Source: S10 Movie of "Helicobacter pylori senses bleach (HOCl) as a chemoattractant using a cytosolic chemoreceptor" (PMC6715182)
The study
The authors examine whether and how the stomach bacterium H. pylori responds to hypochlorous acid (HOCl, the active agent of bleach), an oxidant made by neutrophils during inflammation. They combine biochemistry on purified chemotaxis proteins with assays of swimming bacteria.

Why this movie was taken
It is a point-source assay on live, motile wild-type H. pylori, strain G27. Two recordings are shown side by side: left, micropipette containing buffer only (500 mM phosphate, pH 6.7); right, micropipette containing 10 mM HOCl in the same buffer (labelled NaOCl). There is no fluorescent marker; the bacteria appear as small dark bodies on grey. A baseline is filmed first, then the micropipette is lowered into the swarm and a very gentle constant flow (0.372 pl per minute) begins. Inverted microscope, 40× objective, 37°C, captured at 30 frames per second. The clock at the bottom is hard to read. Scale bar 10 µm.

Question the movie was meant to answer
Does the number, position or swimming of the bacteria change once the micropipette is in place, and does this differ between buffer and HOCl?

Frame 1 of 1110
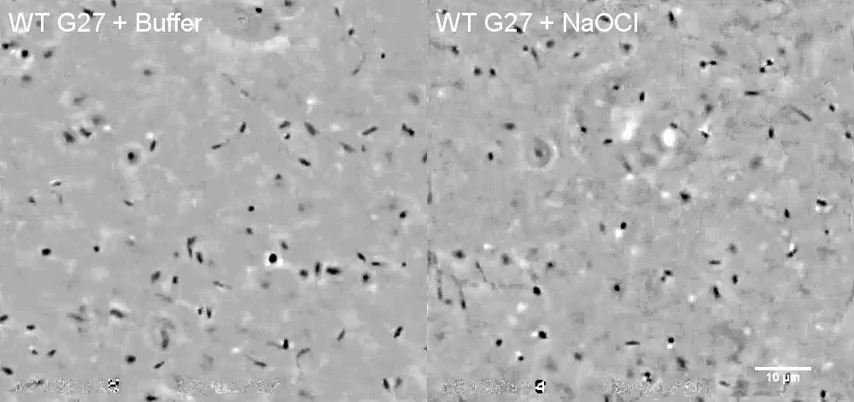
The system is a population of *Helicobacter pylori*, curved to helical rods a few micrometres long that swim with a bundle of sheathed flagella at one pole, too thin to resolve here. From other work, chemoreceptors work through the adaptor CheW to set the activity of the kinase CheA, which phosphorylates CheY. Phospho-CheY acts on the flagellar motors to promote pauses and reversals. Attractants generally make these reorientations rarer, so cells run longer up a gradient, while repellents make them more frequent (PMC12871147).

The experiment asks whether HOCl, the neutrophil oxidant, feeds into this circuit as an attractant, a repellent or simply a poison that stops swimming. The buffer pipette controls for flow, the pipette itself and the concentrated phosphate.

Both populations appear to be at baseline: no pipette is visible, and roughly a hundred cells are scattered through each field without gathering around any point. Cells appear as short rods or dots, probably according to their tilt toward the viewer, and the fainter, blurred ones lie above or below focus, so the bacteria occupy a depth of fluid and can enter or leave view vertically. Starting densities are similar, with slightly fewer cells on the HOCl side. A single frame cannot show swimming, so motility and reversals remain to be judged.

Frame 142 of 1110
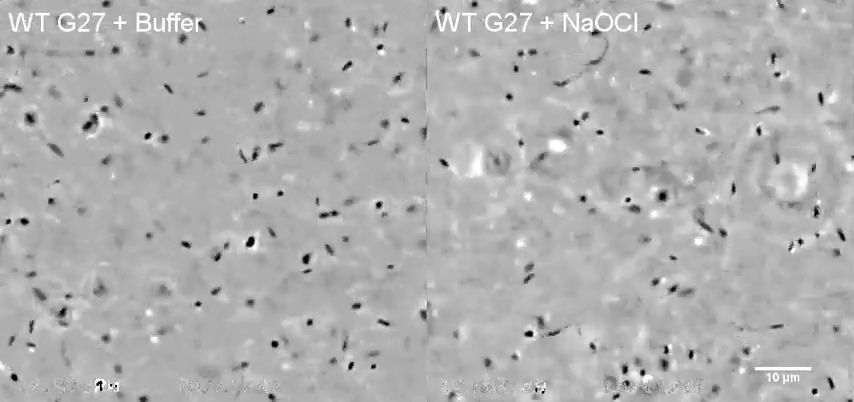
Both populations are swimming vigorously at baseline. Most cells have relocated in under a second, so their positions reshuffle again and again, while a few dark, round bodies in each field creep only a few micrometres over the whole interval (about 4.7 s). That slow creep is probably passive drift, and the faster cells must be driving themselves with their flagella. Thin curved streaks in both fields probably mark the paths of fast swimmers smeared by compression, not long cells.

Cells still spread across each field with no lasting centre of gathering. The loose group near the lower edge of the HOCl field is no more than baseline patchiness so far. No pipette is evident: the ringed, pale bodies in that field drift sideways like out-of-focus material. This scatter fits unbiased runs and reversals with no gradient to read, although individual reversals cannot be followed at this sampling. Both fields therefore start with motile cells at similar density, so a later change can be compared fairly.

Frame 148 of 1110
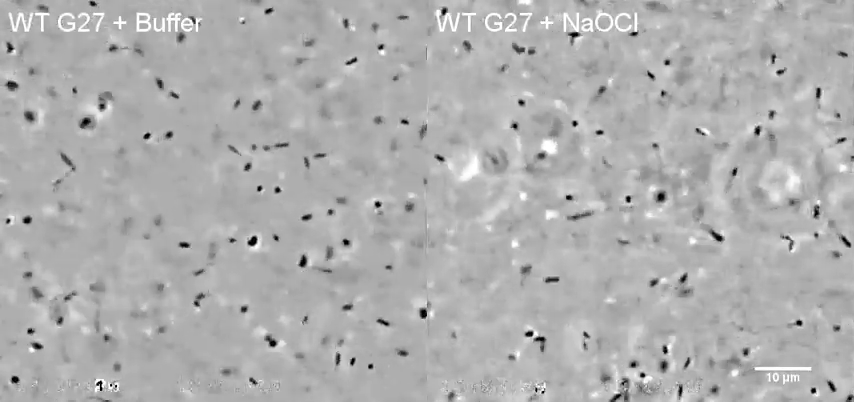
Individual swimmers can now be followed at baseline, and they drive themselves in independent directions, as expected with no shared gradient to read. Over this interval of about 0.2 s, two cells in the middle of the HOCl field cover roughly 7-8 µm toward the buffer side. That is around 35-40 µm/s by the scale bar, fast for *H. pylori* but plausible. Another, nearer the lower edge of that field, runs the opposite way at roughly 30 µm/s, then halts and shrinks to a dot, probably tilting into the viewing axis. The two faster paths are smooth, with no clear reversal, which suggests each was caught within a single run.

Several compact cells beside them barely move, so the fluid in this plane is not carrying the swimmers along. These may be paused, immotile or pointing along the viewing axis, and they are more numerous than my earlier "few" implied.

The ringed pale bodies shift sideways by over 1 µm while those cells stay put, so they probably lie in another plane. They could be debris or part of an approaching pipette. Neither population gathers or thins, so no response to HOCl is evident.

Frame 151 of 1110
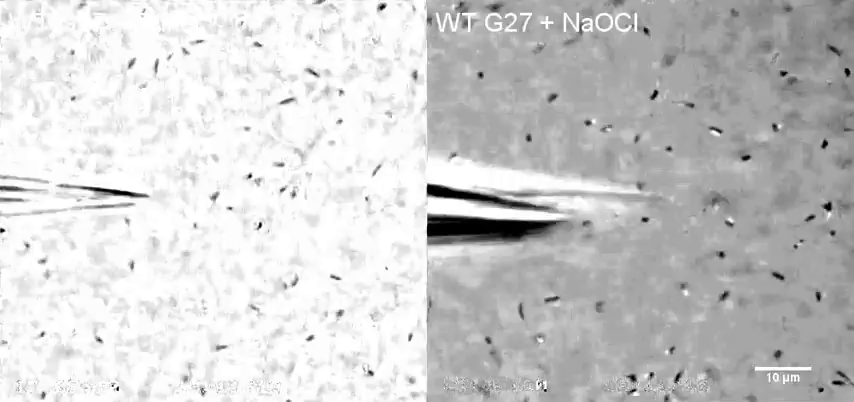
Both populations now have a point source among them, but neither has visibly responded. The micropipettes replace empty fluid within a frame or two, while the background changes and the cells sit in a wholly new arrangement. The recording was therefore cut here: the clocks on screen jump ahead by roughly 10 s in the buffer recording and 20 s in the HOCl recording. No cell can be followed across the join, and how long each population had already been exposed is unknown. The HOCl tip is not yet sharp, so its source is still being positioned.

HOCl is small and uncharged for the most part at pH 6.7, so it should spread tens of micrometres within about a second of release, diluting steeply with distance. At 0.372 pl per minute, I estimate the flow 10 µm from the tip at well under 0.1 µm/s, far too slow to push swimmers, and earlier work with this flow reports no physical effect on nearby bacteria (PMC5245789).

Cells remain scattered around both tips, including one within about 5 µm of the HOCl tip, with neither a cleared zone nor a cluster. The bleached-out buffer field hides faint cells, so its apparent density should not be compared directly. This is the starting point for judging attraction, repulsion or loss of motility.

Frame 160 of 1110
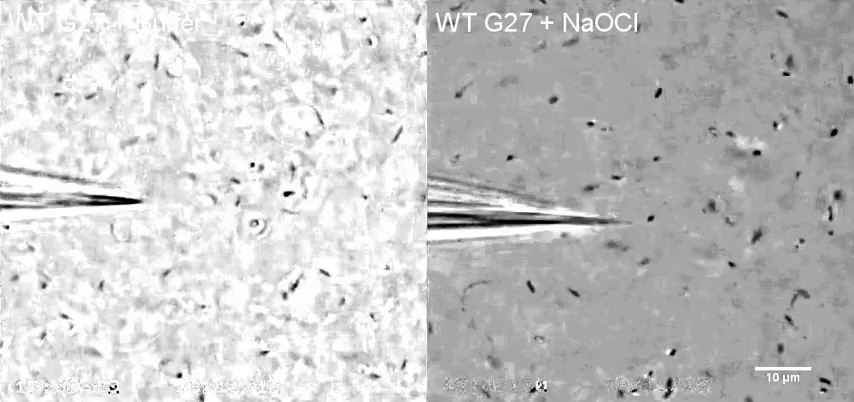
The bacteria are still exploring at random around both tips, with no chemotactic bias yet. Just below the HOCl pipette, one cell sweeps a smooth arc of about 12 µm in 0.3 s, roughly 40 µm/s, passing a neighbour that moves the opposite way at about 15 µm/s. Opposite headings so close together mean flagella, not flow, are carrying them. The arc shows no reversal, and in other bacteria such curving often comes from swimming close to a surface.

The compact cell about 4 µm from the HOCl tip hardly moves, but it was already still when the source appeared, so its stillness is not evidence of poisoning.

The HOCl tip is still shifting and only now sharpens into the cells' plane. Neighbouring still cells keep their places as it moves, so the fluid is little stirred. Neither tip shows clearing or clustering. A stable gradient may not yet exist, so this does not argue against a response.

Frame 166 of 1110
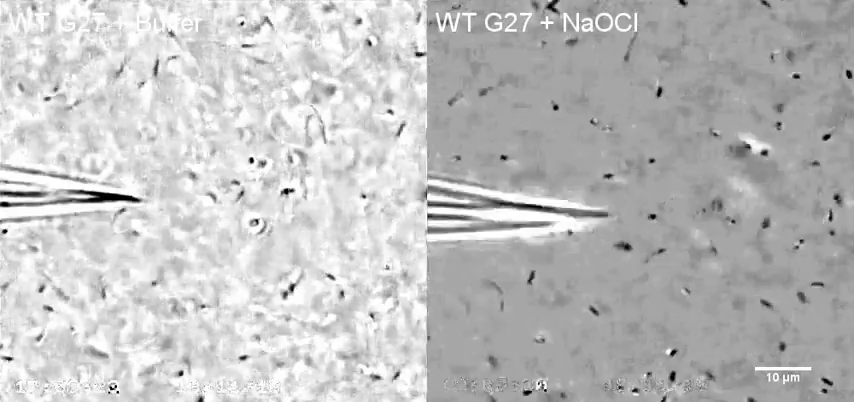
The bacteria keep running and curving around both sources, still without a bias toward or away from HOCl. Below the HOCl pipette, the arcing swimmer straightens out of its curve and glides about 5 µm farther along its own axis in under 0.2 s, roughly 35 µm/s, then slows at the end of that run. Beneath the pipette shaft a second, fainter swimmer enters and traces a tight half-circle roughly 7 µm across without doubling back. Two curved paths at different radii suggest surface-guided circling. A tight hairpin path also appears in the buffer field, so curving is not specific to HOCl.

The slower neighbour advances less than 2 µm as it swings its long axis by perhaps 50°. Flagellar thrust, rolling of a helical body or Brownian rotation could each cause that swing.

The still cell ahead of the HOCl tip is now about 8 µm away instead of 4 µm, but the tip has shifted and the cell has not, so this is not avoidance. With the source still settling, no response can yet be judged.

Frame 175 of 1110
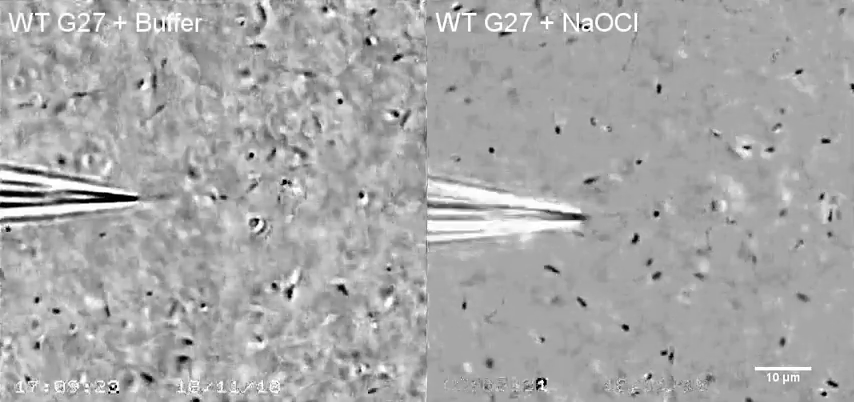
The bacteria still swim without a shared heading, so neither source has produced a chemotactic bias. Below the HOCl tip, the rod that had just run away from the pipette at about 35 µm/s stops and backs up about 2.5 µm along its own axis in 0.3 s, without turning round. That is what a motor reversal looks like, and it is the first plausible one here. Reversals are normal in unstimulated swimmers, so a single case beside HOCl does not indicate repulsion. A second cell sharpens out of a blurred smudge beside it and leaves the other way, covering about 6 µm, so the pair had only met as one rose into focus. Their opposite headings again point to flagellar drive rather than flow.

A nearby rod advances about 4 µm while its axis swings round, showing a curved run at roughly 14 µm/s without a clear reversal. Above the pipette, another rod becomes a round dot, probably tilting into the viewing axis.

The HOCl tip withdraws about 4 µm, which accounts for most of the widening gap to the still cell ahead. As the buffer background darkens, previously washed-out cells become visible, so that apparent increase is exposure, not recruitment.

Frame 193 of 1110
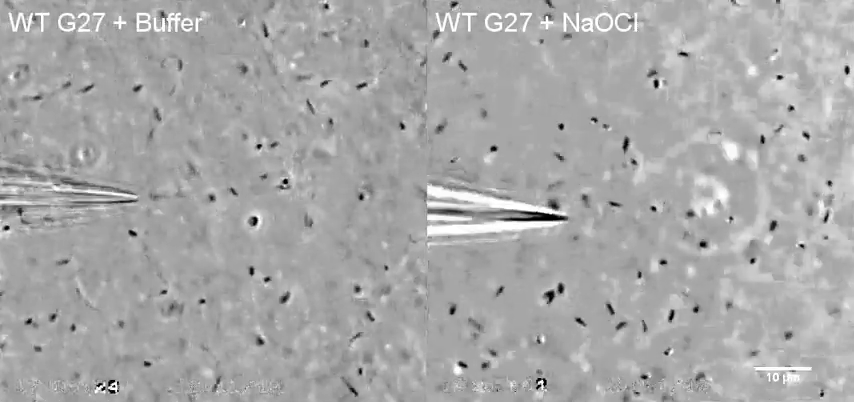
The bacteria keep swimming near both sources, and neither population has yet biased its movement. More cells come into view on the HOCl side over these 0.6 s, from roughly 16 to 23 in the half below the pipette. They are scattered rather than drawn around the tip, so this probably reflects cells entering the focal layer or a slight focus change, which the sharpening rings around the pale bodies also suggest. It cannot be counted as attraction.

A rod ahead of the pipette follows a smooth arc of about 4–5 µm in 0.2 s, still under flagellar power. Below the tip, two cells merge into one outline and then resolve side by side, which supports my earlier reading of overlapping swimmers rather than division. A cell appears within about 4 µm of the HOCl tip and others lie nearby, so there is no abrupt cleared zone.

The HOCl tip still wanders by a few micrometres, carrying any gradient with it, while the buffer tip holds steady and its cells stay dispersed.

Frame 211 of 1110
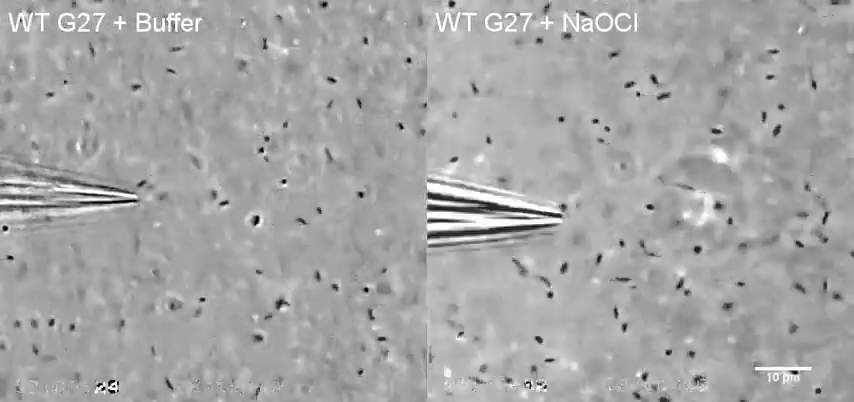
The bacteria keep exploring without a net bias, and a full run and reversal can now be followed. About 23 µm from the HOCl tip, ahead of and below it, one rod swims about 3-4 µm away from the tip's level at roughly 13 µm/s, then backs about 4 µm along the same line in 0.2 s, near 22 µm/s, without turning its body. Changing the direction of flagellar rotation explains this better than reorientation does. A neighbour crosses over 6 µm in a single fast run, near 33 µm/s, so the motors still work at this distance. Such switching is normal in unstimulated swimmers and does not by itself indicate repulsion.

Several swimmers cross within a few micrometres of the HOCl tip and move on, while one compact body stays about 2 µm away, perhaps a stuck or paused cell. Cells also visit the buffer tip. Neither population visibly accumulates or clears, and neighbouring still cells keep their places, so flow is not carrying the swimmers. Lasting attraction would require more arrivals to stay near HOCl than near buffer.

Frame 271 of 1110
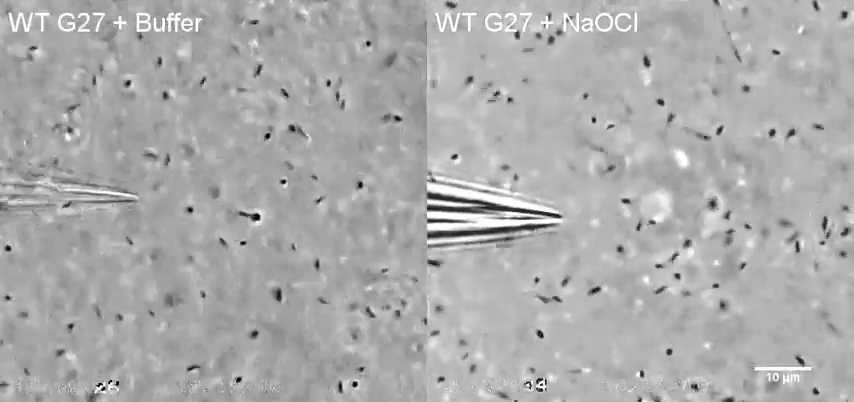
The bacteria have not yet redistributed. Over these 2 s a loose patch of cells forms roughly 15-25 µm from the HOCl tip, ahead of and below it, but the number within 30 µm only dips from about fifty-three to under fifty and returns to just under sixty, close to baseline, and the fluid farther out does not thin. Several cells in the patch barely shift over the last 0.3 s, so some arrivals linger. Chance crossings, pauses or movement between focal planes would all produce such a patch, and no cell can be followed into it from far away.

The 10 µm around the HOCl tip holds almost no cells, yet the buffer tip is nearly as bare, so this is not evidence of repulsion. The compact cell beside the HOCl tip disappears early in the interval, so it was not permanently stuck there.

Buffer cells stay dispersed. Pale bodies drift toward the HOCl pipette at 3-4 µm/s, whereas still cells move only about 1 µm in total, so that drift is not carrying the population.

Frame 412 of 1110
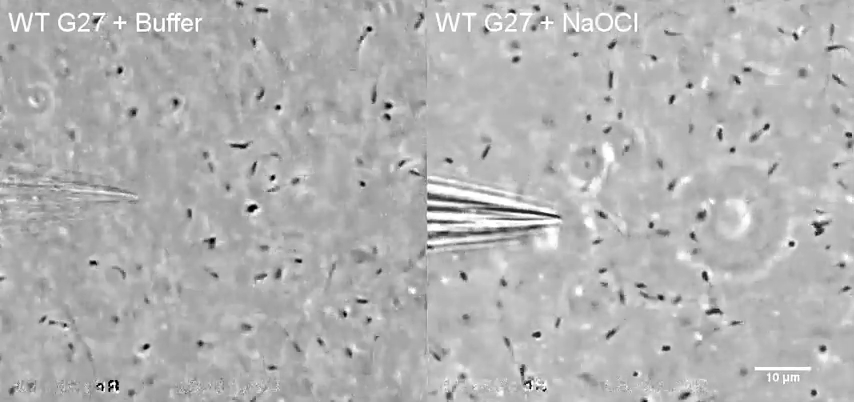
The bacteria still roam around both sources without a sustained accumulation. On the HOCl side, cells keep reaching the tip but do not stay: one or two dark bodies touch it early in the interval, about five line up roughly 15 µm ahead, and both groups have dispersed within a second. Near the end, two cells lie about 7 µm from the tip. HOCl therefore neither excludes nor traps cells so far, and this turnover argues against widespread loss of motility, although individual damage cannot be ruled out.

The loose patch persists without tightening around the source, and a comparable loose group now lies ahead of the buffer tip. Some fifty to fifty-five cells lie within 30 µm of either tip, about what the HOCl side held before the source appeared, so random swimming is enough to explain both.

One compact cell about 24 µm ahead of the HOCl tip shifts only about 2 µm in 4.7 s while its neighbours change repeatedly; a similarly still body in the buffer field means such immobility is not specific to HOCl. Any attraction must still be weak or developing.

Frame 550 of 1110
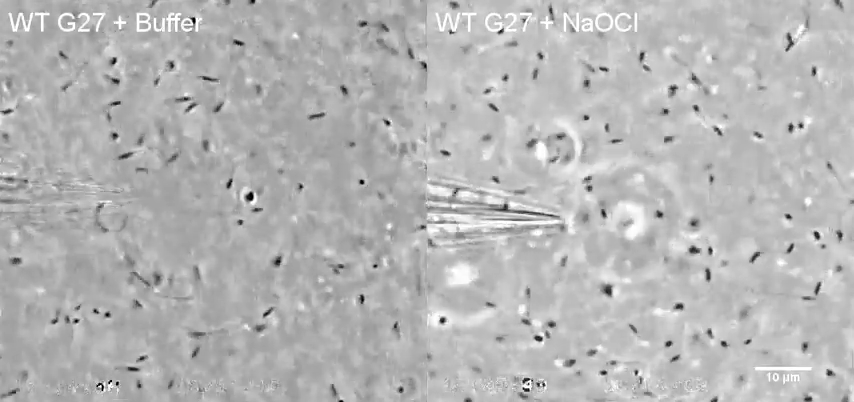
The bacteria are beginning to accumulate around HOCl. Cells within 30 µm of its tip rise from about fifty-five to about seventy over these 4.6 s, while the buffer side stays in the fifties, although the HOCl field started with fewer cells. Attraction would do this by lengthening runs toward the source. Visits to the tip also become a little more frequent without cells settling there: one rod reaches it early on, and in the last 1.5 s a handful of cells sit within about 10 µm and then partly disperse, while only two or three lie that close to the buffer tip.

About 13 s after the source appeared, nearly all cells near HOCl still change position within a second, so the oxidant has not broadly stopped their flagella. From known chemistry, HOCl reacts quickly with thiols and amines, so medium and cells probably consume it as it spreads, which would steepen the gradient.

A few cells also lie close together about 20 µm below the HOCl tip, too few to count as recruitment on their own. The still body ahead of the buffer tip moves only about 2 µm, so it is probably stuck or non-motile.

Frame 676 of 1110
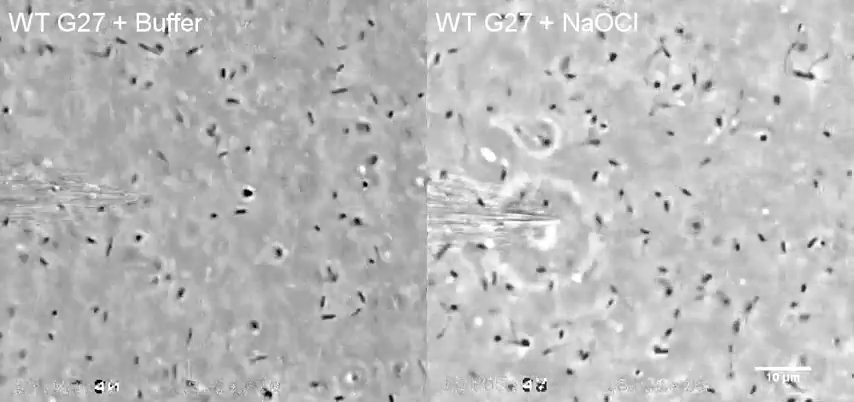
The bacteria keep accumulating around HOCl, as a population that turns over rather than settles. Over these 4.2 s the number within 30 µm of the HOCl tip climbs from about seventy to the mid-eighties, while buffer holds near fifty to fifty-five. The gain is clearest some 10-30 µm out: about four to six cells usually lie within 10 µm of the HOCl tip, against two or three at buffer. These are different individuals: one touches the tip, another passes several micrometres below it, and both have left or moved on within a second. A rise this steady on one side only is more than random swimming would give, and it fits attraction.

About 17 s after the source appeared, most cells near HOCl still reposition between looks, and the rods lying over the pipette outline show that it does not exclude them. Their flagella evidently still work, so enough oxidant to disable motility has probably not built up, perhaps because medium and cells consume it.

The group below the HOCl tip has dispersed except for one compact body creeping about 2-3 µm, probably non-motile. A pale, out-of-focus body now drifts over the tip and could hide faint cells there.

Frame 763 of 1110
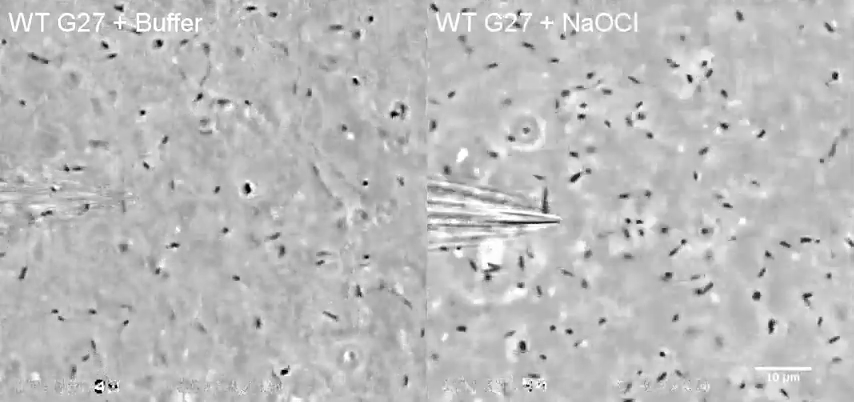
The bacteria now clearly favour the HOCl side, though as a loose, shifting crowd. Over these 2.9 s, about seventy-five to ninety cells lie within 30 µm of the HOCl tip against forty-five to fifty-five at buffer. Within about 10 µm, HOCl cells rise from roughly three to six or seven while the buffer tip keeps about three. A tight group of four, with two more nearby, ends about 13 µm ahead of the HOCl tip; a group so small could be a chance crossing, so the wider excess is the evidence.

That pattern fits attraction, in which longer runs toward the source bring cells back repeatedly, probably through lowered CheA signalling. The HOCl pipette sharpens meanwhile, but the cells themselves stay equally dark, so a focus change is unlikely to explain the excess.

A dark body beside the tip for about a second is followed by a rod within 3 µm, and most neighbours still relocate. About 20 s after the source appeared, HOCl has caused neither evident avoidance nor widespread paralysis.

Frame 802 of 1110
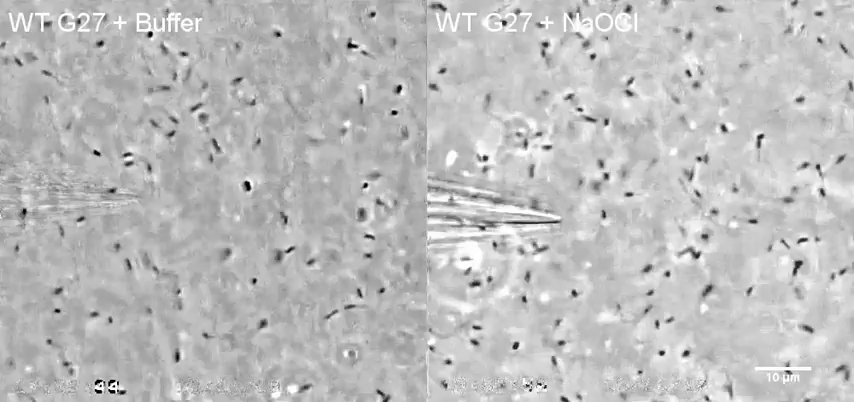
The bacteria still pass through the HOCl zone as individuals, while the excess around the source is maintained. The group of four ahead of the tip breaks up within about 0.2 s, its members pulling apart along separate paths. It was therefore probably a chance crossing and not a cluster forming at the source.

About five cells now lie within 10 µm of HOCl, most beside the pipette shaft, against three or four at buffer. The excess is centred on the source but sits farther out, with cells nearly twice as dense as at buffer 15-20 µm from the tip and no denser than buffer beyond 45 µm. Such a falloff with distance fits attraction and speaks against a simple difference in focus or contrast, which would affect the whole field.

A rod that seems to leave the HOCl tip covers about 6 µm in 0.2 s, roughly 30 µm/s, so its flagella probably survived close contact. Another compact cell, probably the same one throughout, lingers about 7 µm ahead for 0.4 s while creeping about 4 µm, as a slow or briefly paused swimmer might. Neither suggests paralysis.

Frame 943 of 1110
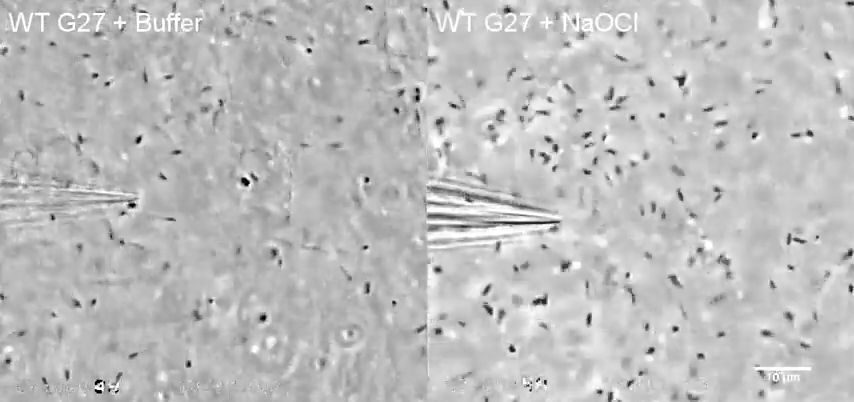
The bacteria accumulate faster on the HOCl side, as a loose halo rather than a tight cluster. Over these 4.7 s, cells within 30 µm of the HOCl tip rise from about ninety to nearly one hundred and twenty, surrounding it above, ahead and below, while buffer stays near fifty. By the end about fifteen crowd a patch roughly 9-15 µm above the HOCl tip.

The patch itself formed within about a second from cells streaking in different directions, so it may prove fleeting. The broader excess is the better evidence, and it fits attraction: longer runs toward HOCl, probably through lowered CheA activity. Within 10 µm the difference remains small, roughly five to eight cells against three to five, and one dark body rests against the buffer tip too. The buffer pipette also sharpens midway, but its cells keep the same contrast, and the HOCl excess is concentrated near the source, so focus alone cannot account for it.

About 26 s after the source appeared, cells beside the HOCl tip keep replacing one another, again arguing against repulsion or widespread paralysis.

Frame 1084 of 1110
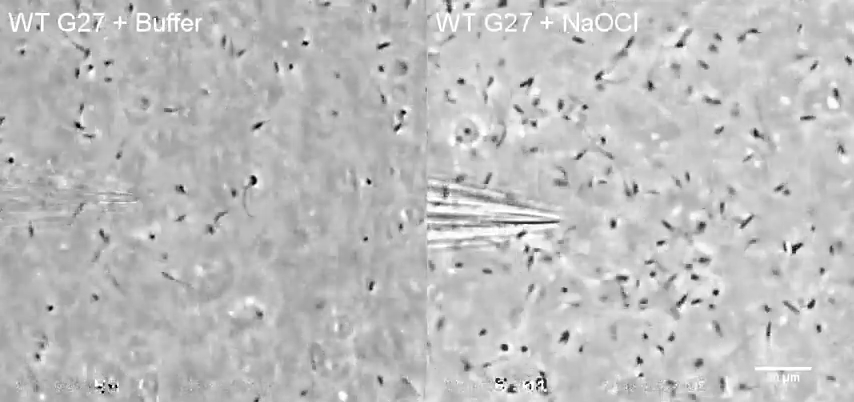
The bacteria keep a clear excess on the HOCl side, which peaks and levels off in this interval as a shifting cloud of active swimmers. Cells within 30 µm number about one hundred and fifteen to one hundred and thirty-five throughout, more than twice the buffer count. The crowded patch above the tip holds for about 0.8 s and thins over the next 0.8 s, so it was one passing crest in this crowd. From about 2.3 s onward the area roughly 15-30 µm ahead of and below the tip is crowded while its members rearrange at every look. The matching area beside buffer stays sparse, apart from a persistent dark body about 20 µm ahead that is probably stuck.

Continuous turnover with a maintained excess is what attraction predicts, probably because oxidant sensing lowers CheA activity and delays reversals. From other work, the cytosolic receptor TlpD is a likely sensor (PMC12871147). The density peaks 15-20 µm out rather than at the tip, where HOCl and buffer hold similar numbers; patchy swarming or a tip at a different depth could contribute.

One body touches the HOCl tip and is gone within a second, and several others cross just below it. In this assay repelled *H. pylori* stop, reverse and leave a cleared zone (PMC5245789). About 31 s after the source appeared no such zone has opened, so repulsion and widespread paralysis remain unsupported.

